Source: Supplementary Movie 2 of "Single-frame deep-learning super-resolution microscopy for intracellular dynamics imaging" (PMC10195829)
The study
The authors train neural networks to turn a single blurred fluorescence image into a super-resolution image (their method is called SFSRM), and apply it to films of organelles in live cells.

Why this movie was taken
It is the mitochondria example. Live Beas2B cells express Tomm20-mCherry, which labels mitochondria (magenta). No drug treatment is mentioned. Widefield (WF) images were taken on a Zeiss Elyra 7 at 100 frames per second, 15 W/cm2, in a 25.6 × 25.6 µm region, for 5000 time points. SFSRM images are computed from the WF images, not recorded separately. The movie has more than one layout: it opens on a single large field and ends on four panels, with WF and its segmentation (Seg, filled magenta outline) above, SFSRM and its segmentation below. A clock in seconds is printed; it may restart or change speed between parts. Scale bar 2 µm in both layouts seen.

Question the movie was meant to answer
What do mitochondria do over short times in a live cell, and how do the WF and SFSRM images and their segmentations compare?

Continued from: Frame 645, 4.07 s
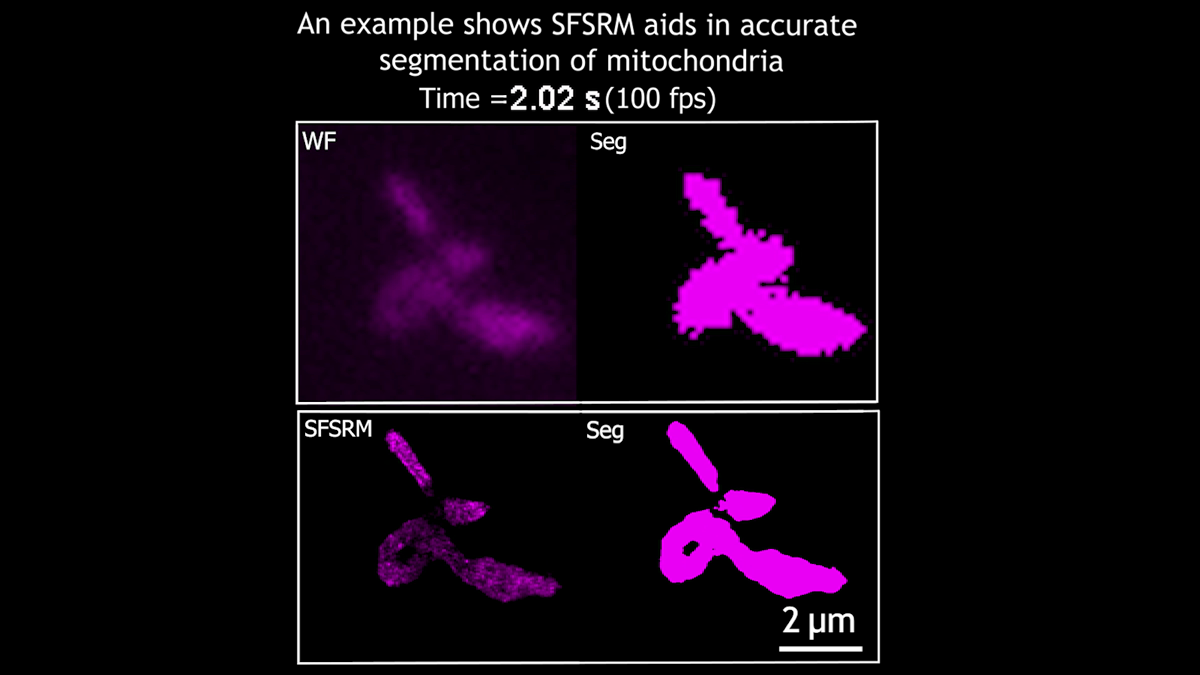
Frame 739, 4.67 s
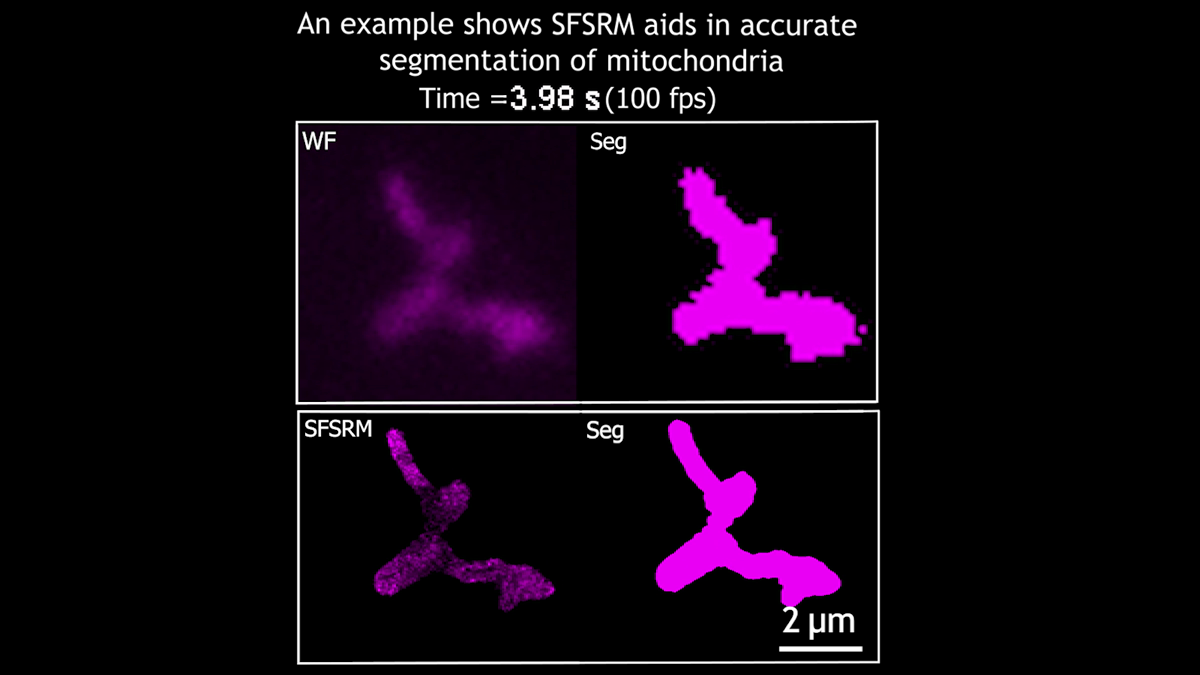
The oval mitochondrion settles onto the rod. It turns upright by about 2.2-2.35 s with its centre moving only about 0.2 µm, and SFSRM links it to the rod in every sampled image from 2.48 through 3.98 s. WF also shows the pair as continuous. After the earlier flickering, this steadiness gives fusion some support, though 1.5 s of end-to-side contact would look the same. The oval's link to the curl stays unsteady longer: it is open in most images between 2.94 and 3.15 s, with a gap of about 0.3 µm at 3.02 s, then closed from about 3.3 s onward. WF dims there without parting, so inference could exaggerate the gap.

The curl loses its hole by 2.69 s and becomes a stout rod, while its WF signal also narrows, so the loop probably folded or tilted edge-on. Its join to the spindle opens in isolated images at 3.23-3.27 and 3.40 s and closes within 0.1 s, too quickly to count as division. It does show that the join is thin or faint, so my one-looped-tubule idea is less secure. The spindle's inner part then thins as its outer end bends, consistent with a flexible tubule flexing.

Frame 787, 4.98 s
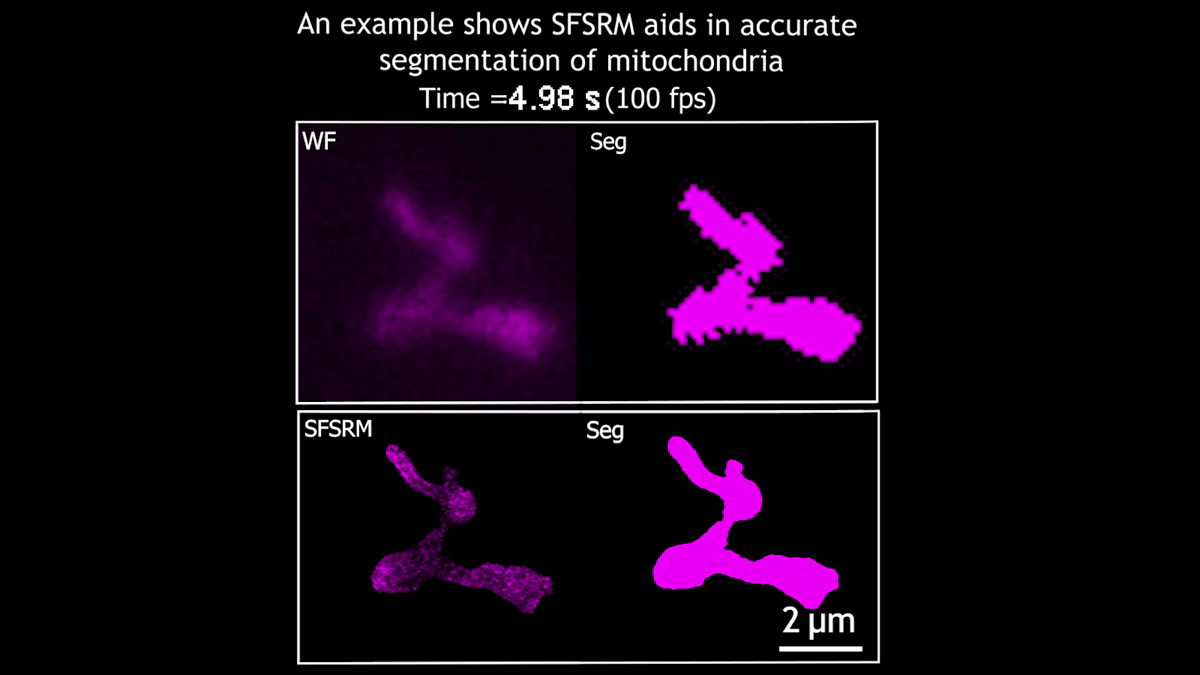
The rod and oval now move as a unit while their link to the curl draws out into a strand. The rod and oval stay joined in every sampled image, 2.5 s after they settled together at about 2.48 s, and by 4.98 s form a curved tubule with a swollen end in line with the rod. That strengthens the case for fusion, though firm docking would look the same. After 4.65 s the rod's free tip is drawn about 0.5 µm toward the oval as the rod bows, while the oval shifts only about 0.3 µm overall, so uneven pulling or bending is likelier than transport of the pair.

The strand to the curl narrows from about 0.4 µm around 4.0-4.5 s to roughly 0.3 µm in the last 0.2 s, but never parts in SFSRM. Raw WF also dims there and its segmentation nearly parts, so the weakening is probably real. It could be a stretched membrane link or a loosening contact; fission is not established. The curl and spindle remain continuous in every image, which favours my one-looped-tubule idea again.

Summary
Mitochondria in this untreated Beas2B cell form a mixed population of dots, rods and branched tubules, which mostly bend, pivot and exchange contacts with little travel. In other cells, microtubule motors move mitochondria, while mitofusins, OPA1 and Drp1 remodel them; none is labelled here. Over the first 49.85 s of the printed clock, most joins and gaps reversed. The arch continuous at 41.55 s was two bodies by 46.55 s, whereas two joins at the outer end of the band, both present by 41.95 s, still held at 49.85 s. Small mitochondria made short runs of about 0.5-1.5 µm, at up to roughly 1.5 µm/s, probably motor-driven. One went almost 2 µm toward the band between 39.45 and 44.05 s, then came about 1.5 µm back by 45.30 s.

On the restarted clock of the close-up, a small mitochondrion lay close to the oval at about 0.12-0.35 s, then to the longer one until about 1.1 s. It was free from about 1.15 s and left the crop around 3.57 s. A small body, probably the same one, returned from about 4.0 s and met the oval again at 4.45-4.54 s. In the last group (third clock), a rod and oval stayed joined from 2.48 to 4.98 s while their link to a curled tubule thinned. No fusion or fission was proven.

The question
The movie answers this partly. It clearly shows flexing, pivoting, brief runs and reversible contacts within seconds. Tomm20 marks only the outer membrane, so touching, overlap and fusion look alike, and focus changes can mimic division.

SFSRM gives narrower mitochondria and cleaner outlines. At the start of the last group, WF segmentation merged the mitochondria and filled the curl's hole, whereas SFSRM kept both gap and hole. But SFSRM bridges between close neighbours often appear and vanish between images 0.04 s apart: the small mitochondrion's links changed 19 times in the first 28 close-up images, and the oval's about 25 times in 48 images of the last group. Joins that persist over many images, or that raw WF supports, deserve more trust than a single image. Accuracy needs an independent super-resolution reference.

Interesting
1. Rods swung 50-70° while their centres moved only about 0.3 µm, and one close-up partner turned about 25-30° within roughly 0.2 s, twice and in the same sense, without contact. Uneven motor pulls or a tether at one end could cause this. The motion is clear in-plane, the cause uncertain. Label microtubules, actin and ER, then compare nocodazole, latrunculin and ATP depletion.

2. Apparent joins lasted from about 0.1 s (the second contact with the oval) to about 8 s (the two outer-end joins). Brief ones may be docking or inference, and longer ones fusion. I am fairly sure of the range, but not of the mechanism. Photoactivate a matrix GFP in one partner and watch for transfer, with and without OPA1 or mitofusins, imaging in 3D to exclude overlap.

3. The fastest runs were made by small mitochondria, and one nearly retraced its path, while larger ones mainly flexed. Opposing kinesin and dynein on one mitochondrion (PMC8319186) could explain the reversal, and size may limit transport through drag or extra tethers. Confidence in the single reversal is good, in the size rule low. Track many in 3D by size, then perturb Miro, TRAK, kinesin or dynein.

